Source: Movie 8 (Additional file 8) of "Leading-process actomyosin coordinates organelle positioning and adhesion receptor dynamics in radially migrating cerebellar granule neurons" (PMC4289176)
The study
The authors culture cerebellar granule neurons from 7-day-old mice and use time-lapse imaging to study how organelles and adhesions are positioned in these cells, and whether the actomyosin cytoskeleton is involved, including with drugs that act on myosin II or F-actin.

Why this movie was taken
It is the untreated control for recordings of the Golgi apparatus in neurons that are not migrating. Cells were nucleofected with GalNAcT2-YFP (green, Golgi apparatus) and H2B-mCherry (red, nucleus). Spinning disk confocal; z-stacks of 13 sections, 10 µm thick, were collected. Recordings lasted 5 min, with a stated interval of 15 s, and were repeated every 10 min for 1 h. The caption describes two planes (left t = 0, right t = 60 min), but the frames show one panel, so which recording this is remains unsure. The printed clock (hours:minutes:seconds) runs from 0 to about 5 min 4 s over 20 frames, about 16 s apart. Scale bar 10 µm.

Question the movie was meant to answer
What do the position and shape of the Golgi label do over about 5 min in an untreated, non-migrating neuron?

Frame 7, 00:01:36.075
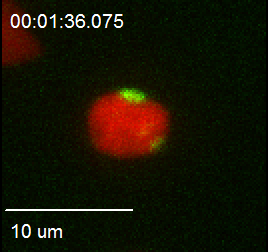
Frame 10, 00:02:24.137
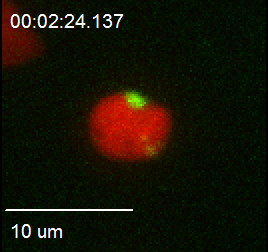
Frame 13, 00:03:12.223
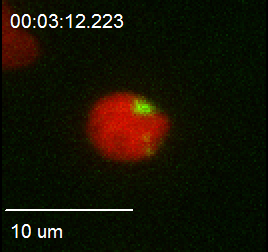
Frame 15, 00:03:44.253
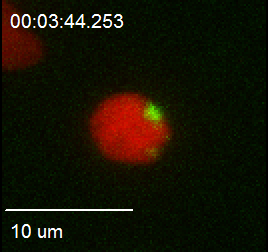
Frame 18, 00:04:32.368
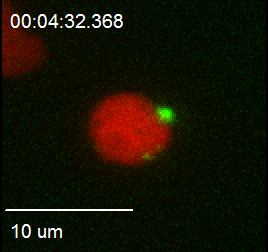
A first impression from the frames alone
The nucleus turns in place in a non-migrating neuron, and the main Golgi body swings around it in the same sense. Seen: from 1:20 to 5:04 the H2B-mCherry chromatin pattern turns by about 50° (earlier measurement) while the nucleus hardly changes place. The main GalNAcT2-YFP body swings about 65° in the same sense. The two match until about 3:12, then the Golgi goes further. Known: nuclear rotation has been reported in migrating granule cells and linked to kinesin-1 and Nesprin-2 (PMC11310688). Inference: an untreated cell that is not translocating may still have active perinuclear microtubule forces, so some 'Golgi movement' in this control may be turning shared with the nucleus. If so, comparisons with drug-treated cells should be made in the nuclear frame as well as the laboratory frame.

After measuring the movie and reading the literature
One resting neuron's nucleus turns; Golgi partly follows
In one untreated nerve cell that was not migrating, the nucleus turned about 45 degrees almost on the spot in under four minutes, and the Golgi rode along for part of that time but also slid over the nucleus by itself; six other recordings of such cells showed no comparable turning.

Two things limit this finding from the start. It was seen in one cell: of seven recordings measured with the same method, in six movies, only this one shows sustained turning, and the untreated or probably untreated ones among the other six do not repeat it. And the tests that would settle its meaning, a membrane marker and registration in three dimensions, cannot be run on these files.

Within this cell the observation is sound. Chromatin texture, with the nuclear rim and Golgi masked, turns clockwise by about 45 degrees between 1:20 and 5:04 (38-45 by different methods), while the nuclear centre moves less than half a micrometre. All parts of the nucleus turn the same way, though by unequal amounts, 29 to 47 degrees. Planted turns are recovered in every movie, and simulated tumbles are not mistaken for turns. An oblique axis remains possible, and direct matching over the whole window is only moderate.

The Golgi follows only partly. It swings 68 degrees in the same sense. It keeps pace with chromatin until about 2:40, then moves some 23 degrees ahead. In the first 80 seconds the nucleus had already turned about 25 degrees while the main Golgi body did not follow; at the end of that time it shifted from over the nucleus to a dent at its rim, so its two-dimensional angle is uncertain there.

The consequence is modest. In the window, the Golgi's net displacement falls from 3.4 to 1.6 micrometres when measured in the turning nuclear frame, and its mean speed from 0.019 to 0.013 micrometres per second (rescaled). This shows that laboratory-frame Golgi speed can include nuclear turning. It does not show that this affects the paper's drug comparisons, because most cells measured did not turn.

The cause is untested. In migrating granule cells, nuclear rotation is attributed to kinesin-1 and dynein acting through Nesprin-2. That could apply here, but a rolling soma or an actomyosin cause is not excluded. The still blebbistatin cell says little, since untreated cells were also nearly still.

The source paper appears to plot this recording in Figure 3A as the 60-minute control, with Golgi positions over a single still nucleus. No mention of rotation or of a nuclear correction was found. What is left as new is one resting neuron showing a behaviour already known from migrating ones, with loose Golgi coupling.

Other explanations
1. Whole soma rolls or twists, about 30%, not excluded. For: small Golgi body also swings clockwise; no membrane label. Against: main Golgi does not follow in frames 1-6 and later runs about 23 deg ahead, so contents do not turn as one solid body; a rolling soma with a separately moving Golgi remains possible.
2. Golgi pushes and dents the nucleus, dragging or reshaping it, about 10%. For: the dent travels with the Golgi; the top part of the nucleus turns least (29 deg); direct 6->20 correlation is only 0.58. Against: turning in frames 1-6 when the main Golgi does not lead; turning in parts away from the dent.
3. Out-of-plane tumble or focus change alone, about 3%. Simulated tumbles give about 0 deg. An oblique axis is quite possible.
4. Drift, field rotation or noise, about 2%. Centroid nearly still; planted turns recovered; other recordings near zero.

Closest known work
Nearest opened: PMC11310688 (Nesprin-2, JCB 2024; passages). Same: mouse cerebellar granule cells, nuclear rotation (attributed to kinesin-1, citing Wu et al. 2018), less rotation and weaker nucleus-centrosome coupling in Nesprin-2 mutants. Differs: migrating cells in reaggregate culture; no Golgi in the passages read.
PMC7080992 (review 2020; passages): frequent nuclear rotation during granule cell migration, explained by transient kinesin and dynein forces; centrosome moves around the nucleus.
PMC12387757 (not opened, abstract opening only): clockwise nuclear rotation in isolated epithelial cells, linked to actomyosin.
Wu et al. 2018 was not found by search and not read; it may already include pausing cells.
Left as new: one granule neuron turning its nucleus without translocating, with a Golgi that follows only part of the time.

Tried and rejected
Local patch-flow fit returned no output and was dropped. Outline orientation not used because the dent distorts it. Moving dent as the sole source of apparent rotation: rejected by masking and part-nucleus fits. Pure tumble: rejected by simulation. Golgi threshold as the source of its angle change, including the frame 5-6 jump: rejected. My earlier view that Movies 19 and 20 could not be measured: dropped after planted turns were recovered in them; they do not repeat the finding. Reading the still blebbistatin cell as a drug effect: rejected, since untreated cells were also nearly still. Control versus drug statistics not attempted.

